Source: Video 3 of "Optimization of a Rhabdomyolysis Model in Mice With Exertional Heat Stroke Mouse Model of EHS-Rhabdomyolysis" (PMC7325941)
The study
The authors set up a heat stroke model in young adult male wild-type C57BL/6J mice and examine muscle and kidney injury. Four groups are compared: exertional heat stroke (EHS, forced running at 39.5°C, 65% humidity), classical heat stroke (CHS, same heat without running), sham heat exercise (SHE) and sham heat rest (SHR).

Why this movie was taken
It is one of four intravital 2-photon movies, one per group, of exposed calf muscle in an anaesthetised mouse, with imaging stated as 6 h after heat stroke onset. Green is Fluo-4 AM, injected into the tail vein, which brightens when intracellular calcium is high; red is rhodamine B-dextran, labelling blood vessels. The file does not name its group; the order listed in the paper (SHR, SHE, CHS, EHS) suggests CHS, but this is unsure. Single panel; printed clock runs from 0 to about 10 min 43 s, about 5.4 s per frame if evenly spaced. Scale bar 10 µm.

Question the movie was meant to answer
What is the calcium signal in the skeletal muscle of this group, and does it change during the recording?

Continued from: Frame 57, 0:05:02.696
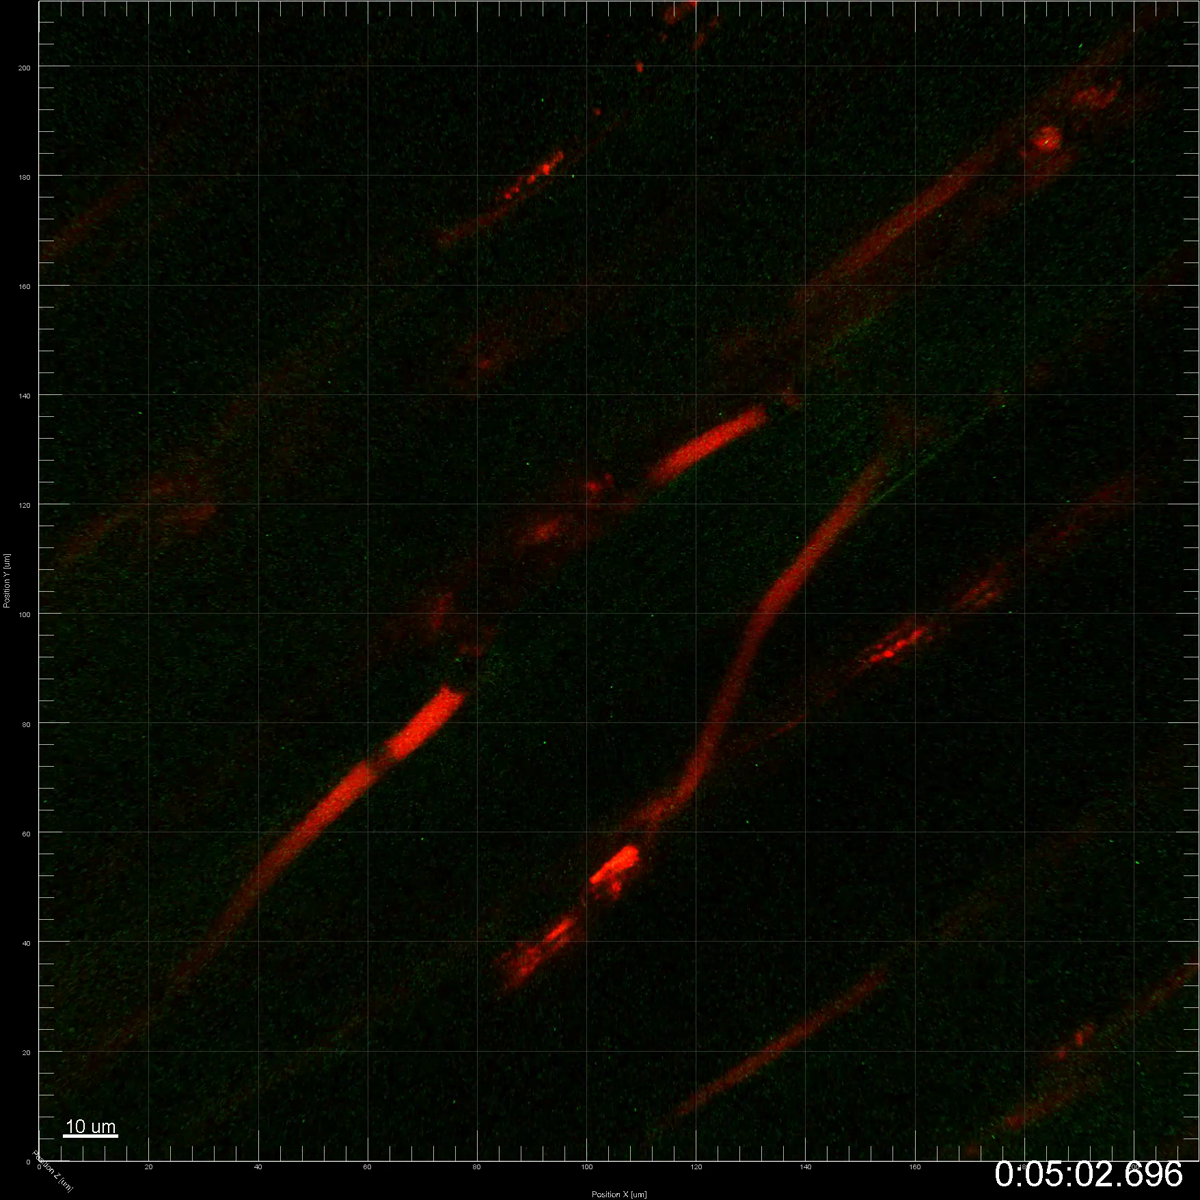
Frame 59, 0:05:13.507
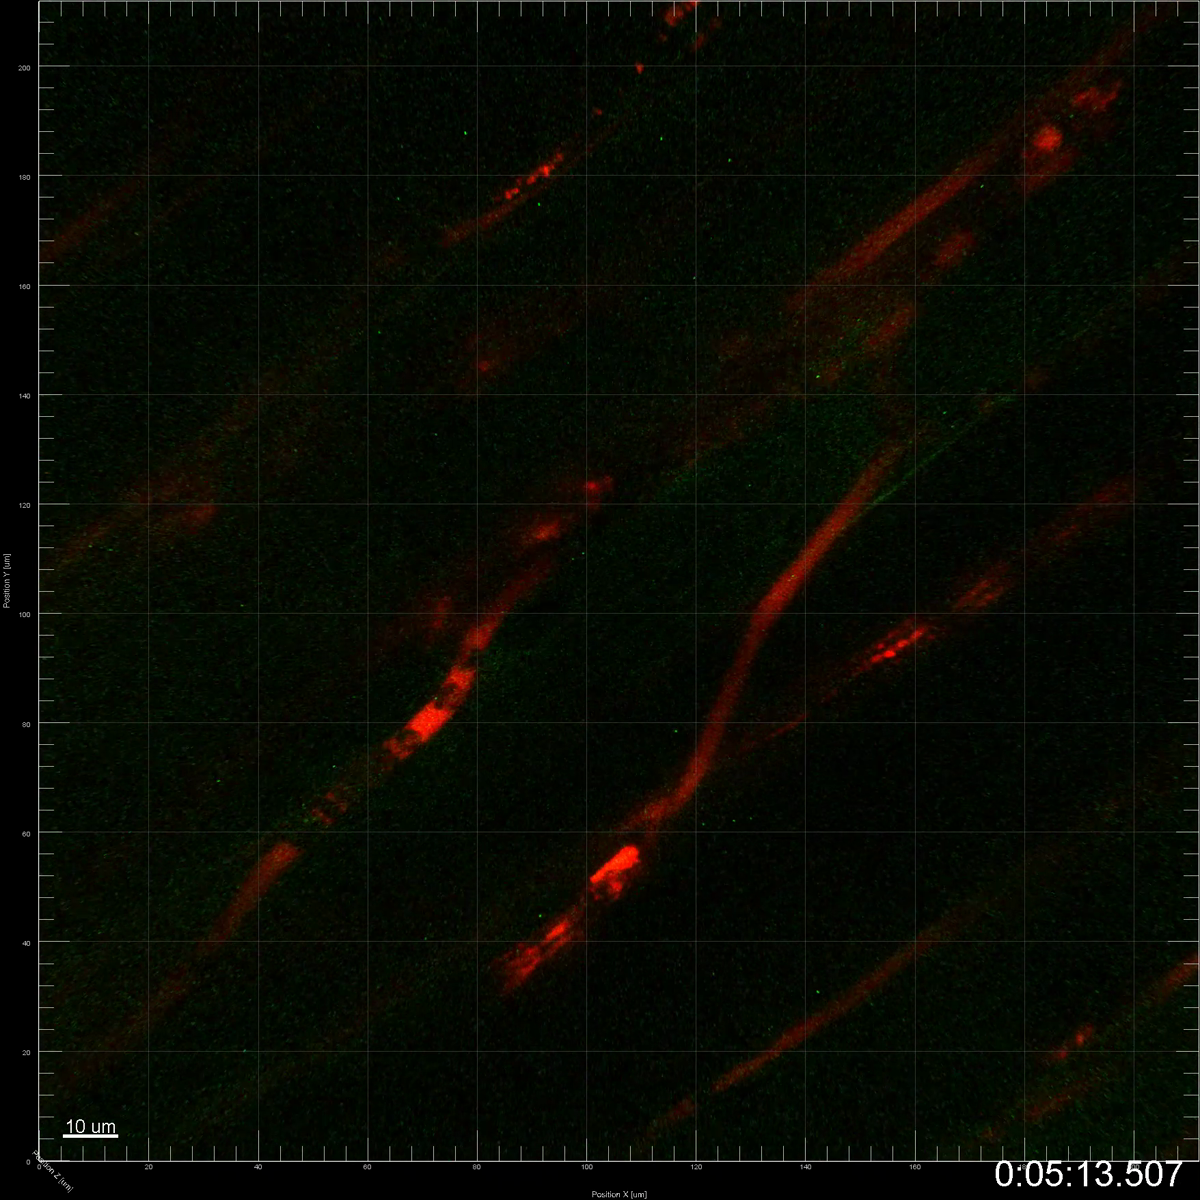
Blood in the central capillary now moves as a single train away from the fork, and it speeds up. Over the first 5 seconds the ends of both plasma columns and a cell-sized gap advance together by about 10–13 µm, roughly 2 µm/s. This confirms the direction in my last note. Over the next 5 seconds the leading column and the blood cells behind it, if matched correctly, travel about 30 µm, or 5–6 µm/s. That is still far below usual muscle capillary flow, so reperfusion is partial.

New plasma, broken up by blood cells, reaches the bend, while the stretch toward the fork loses dextran, probably as more blood cells follow. Plasma also appears in small segments alongside the upper capillary, which fits a rise in driving pressure or an opened upstream vessel, though neither is visible.

The granules stay fixed while blood passes, so they are attached or held outside the stream. The fibres show no sustained Fluo-4 rise, so no reperfusion-triggered calcium release is detected so far.

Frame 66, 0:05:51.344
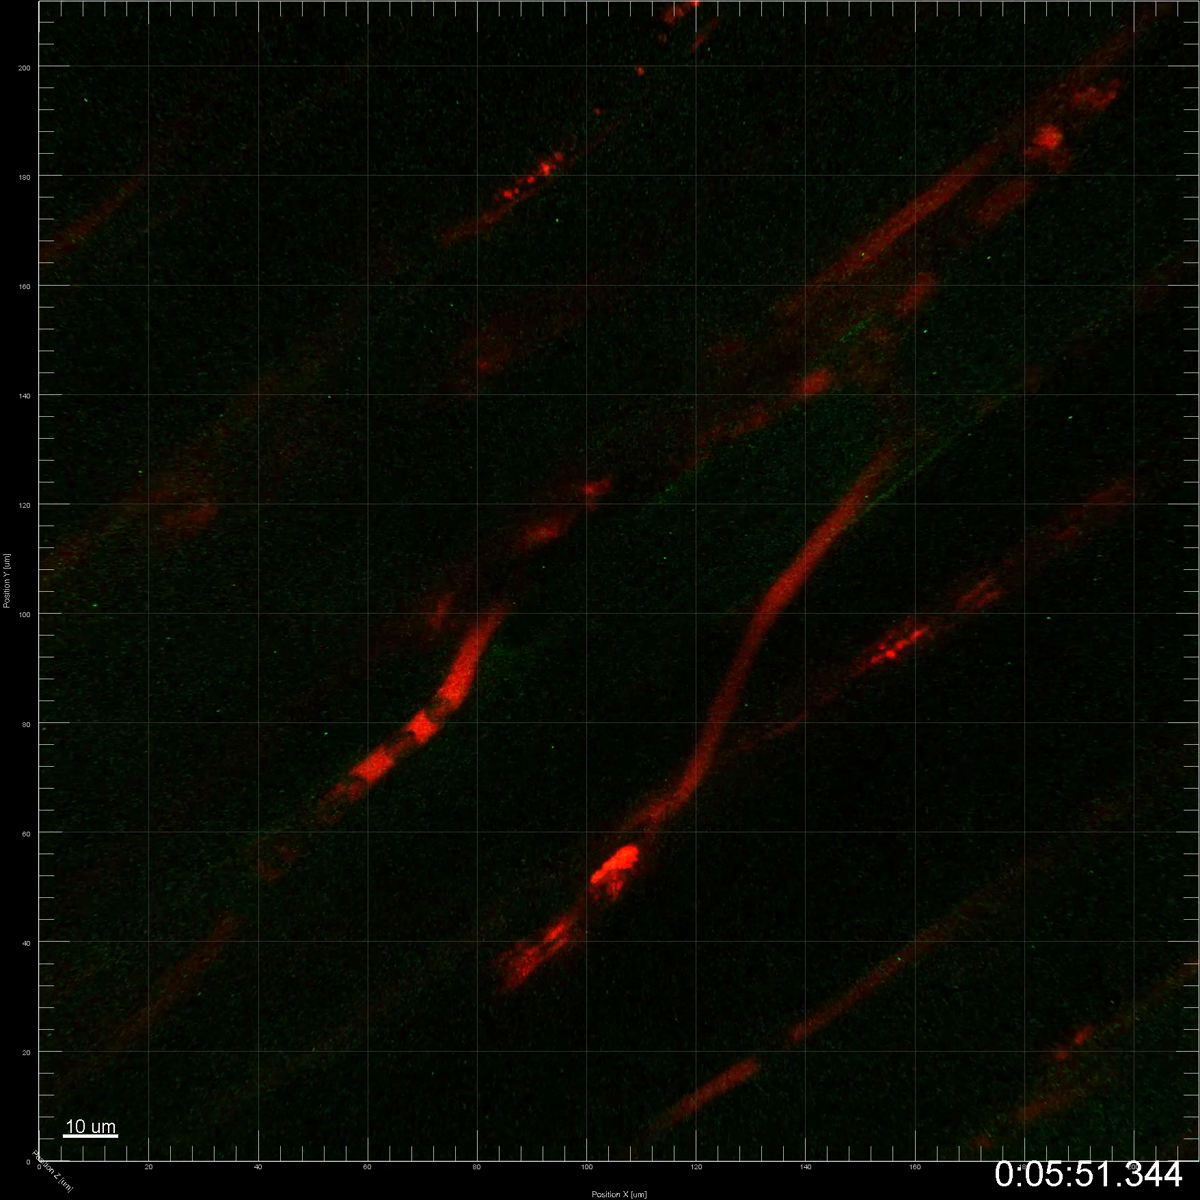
The capillary blood is slowing back toward near-stasis, so the reperfusion was a brief episode rather than a lasting recovery. In the central vessel, the plasma columns and the blood cells between them keep their order and move about 13 µm away from the fork. Most of that comes early: the speed falls from about 0.7 µm/s to 0.4, then to 0.1 or less over the last 10 seconds. Dextran-poor blood follows behind, probably packed red cells.

The capillary near the lower edge stops in a different way. Its blood-cell gap waits near one end of the visible stretch, is replaced by or slides to a place about 13–15 µm farther along around 5:24, in the opposite direction to the central train, and then holds. A plasma segment newly arrived near the fork also stays put. The central vessel's gradual slowing suggests a fading pressure difference, from arteriolar tone or downstream resistance, more than one cell jamming abruptly, though added cells could also raise resistance.

The fibres show no Fluo-4 wave or sustained rise as flow returns or fades, so no calcium response to either is detected, with dye loading still unproven.

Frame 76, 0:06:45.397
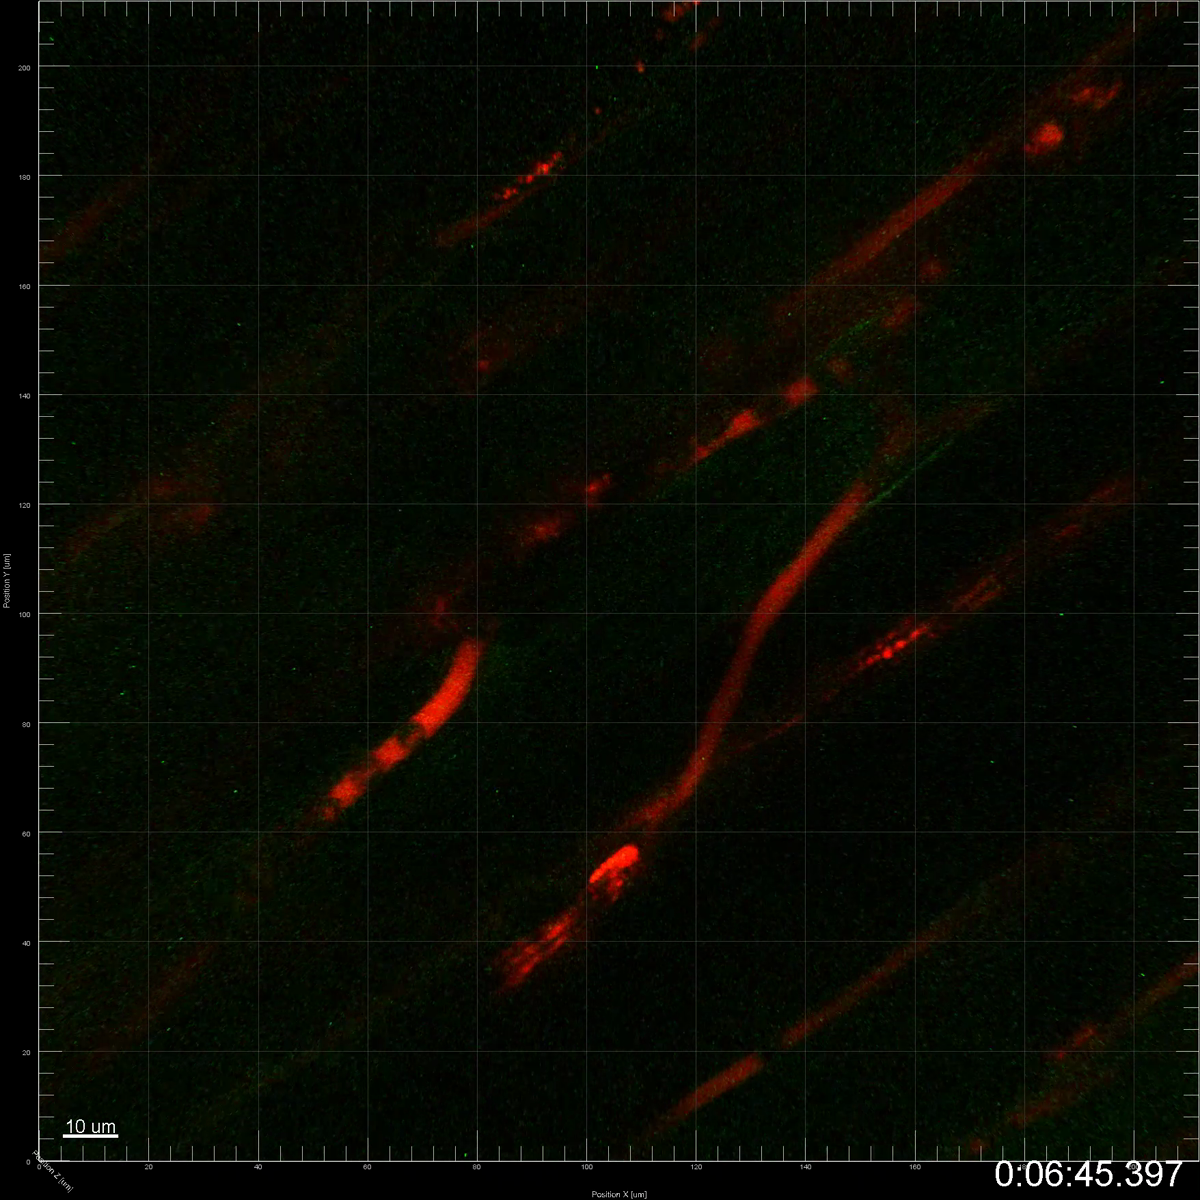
The blood falls back to a near-standstill, then slips once more and stops. In the central capillary the plasma columns and blood cells move less than 1 µm in 32 seconds. Within the single 5-second step ending at 6:29 they jump together about 5 µm away from the fork, at 1 µm/s or more, and then creep only about 1 µm over the last 16 seconds.

A new plasma segment appears between this vessel's bend and the fork during the same step. The end of the long plasma column in the smoothly filled neighbour retreats by about 7 µm, while plasma appears in the short vessels beyond it. The granules do not jump, so this is blood moving in both vessels. Shared, stepwise slips favour a brief pressure change in common feeding or draining vessels over one jammed cell freeing itself. The vessel near the lower edge hardly moves, so the pulse did not reach all capillaries equally.

No fibre shows a Fluo-4 flash or sustained rise, so no calcium response to this slip or the renewed stasis is detected.

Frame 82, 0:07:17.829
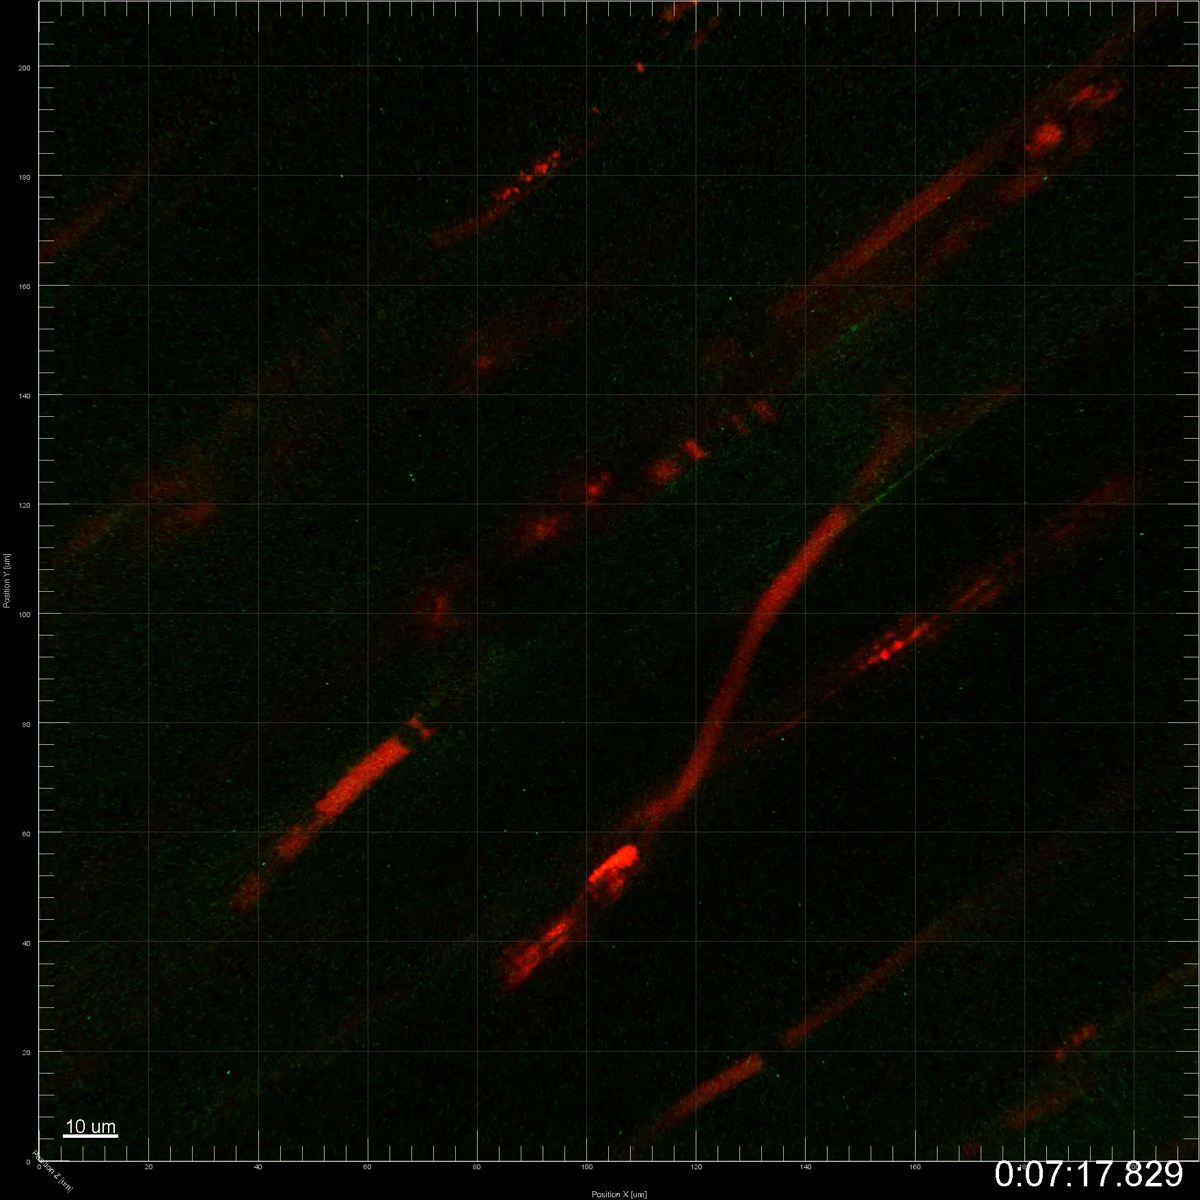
The capillary blood stays jammed for about 27 seconds, then lurches forward within the final 5-second step. In the central vessel, the long plasma column and the two smaller plasma segments ahead of it keep their order and advance about 23 µm away from the fork, at least 4 µm/s. This is much faster than the last slip, though still slow for a capillary.

Thin, pinched plasma slivers appear behind the column and farther upstream, probably fluid trapped between closely queued red cells. New, diffuse plasma also enters near the fork. The smoothly filled neighbour's column end retreats about 3 µm in the same step, again suggesting a shared pressure change, while the vessel near the lower edge stays still. Repeated stop-and-go fits intermittent arteriolar tone or temporary red-cell jams better than a permanent clot. A few plasma spots between bend and fork do not move with the train, so they may lie on the wall or in another vessel.

The fibres show no Fluo-4 flash or sustained rise, including during this lurch.

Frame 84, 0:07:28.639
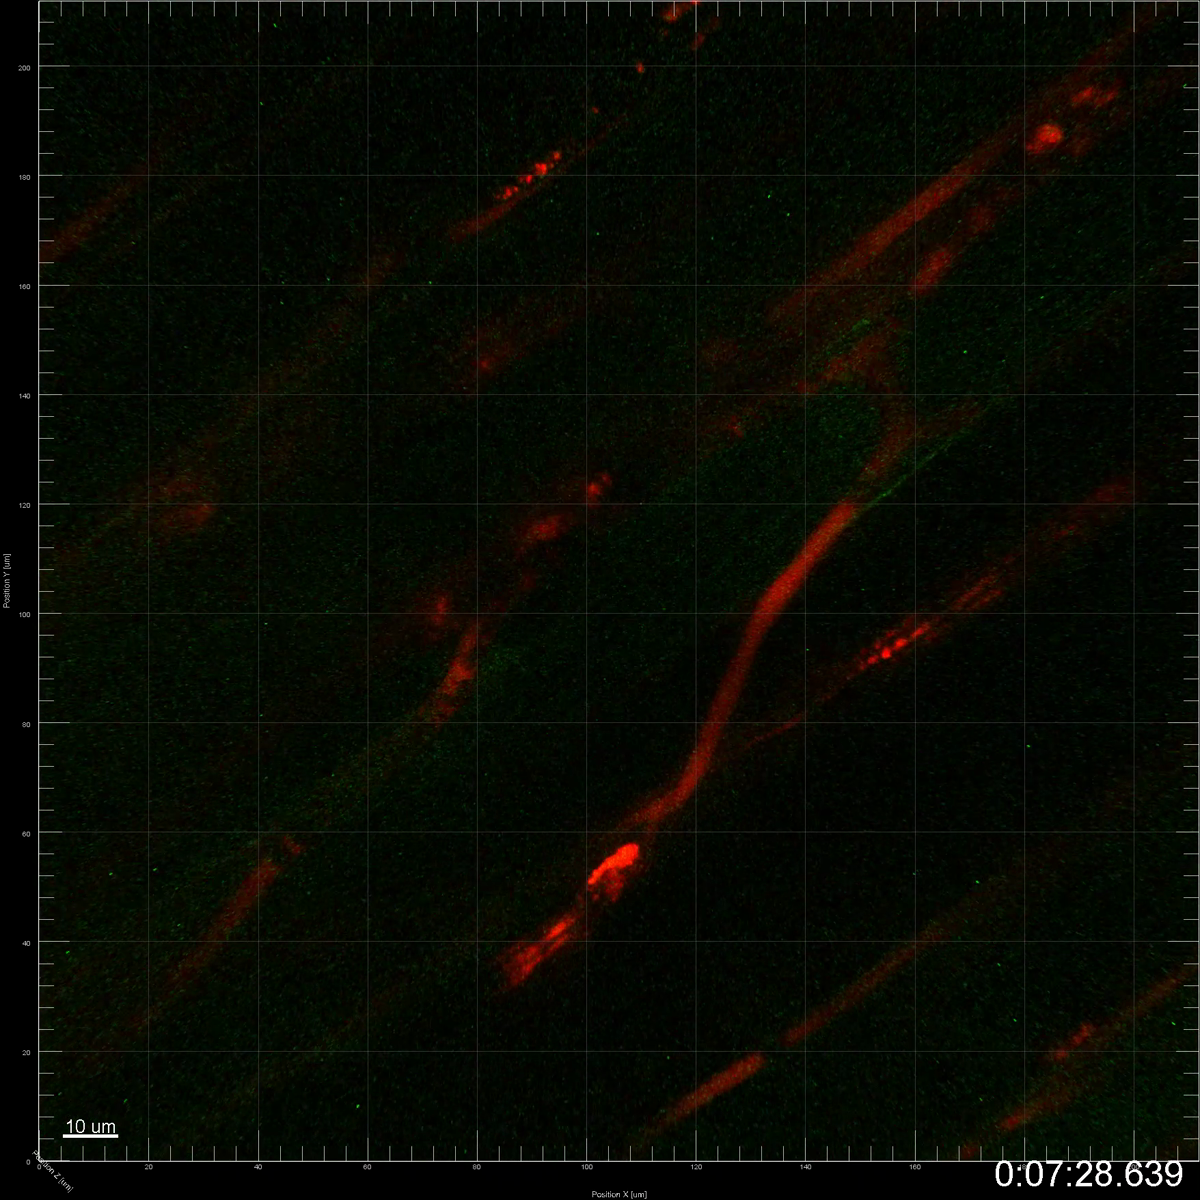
The lurch becomes a short run of flow. In the central capillary, the long plasma column moves as one about 13 µm away from the fork in the first 5 seconds and about 20 µm in the next, so speed dips to roughly 2 µm/s and then rises to nearly 4. A dextran-poor stretch, probably packed red cells, follows it, and ragged new plasma then reaches the bend.

Plasma now also outlines a short bridge between the smoothly filled neighbour's fork and the upstream end of the central vessel. If they truly join rather than overlap in depth, a common junction would explain why their slips coincide. The neighbour's plasma end holds its retreat for one step and then regains about 2 µm, while the vessel near the lower edge hardly moves. Several plasma spots stay put as the pinched slivers beside them disappear, which supports their lying outside the moving stream.

The fibres show no Fluo-4 wave or sustained rise. A faint Fluo-4 band beside the central vessel becomes easier to see once bright plasma leaves the lumen, but it is no stronger than before, so it is not a calcium response.

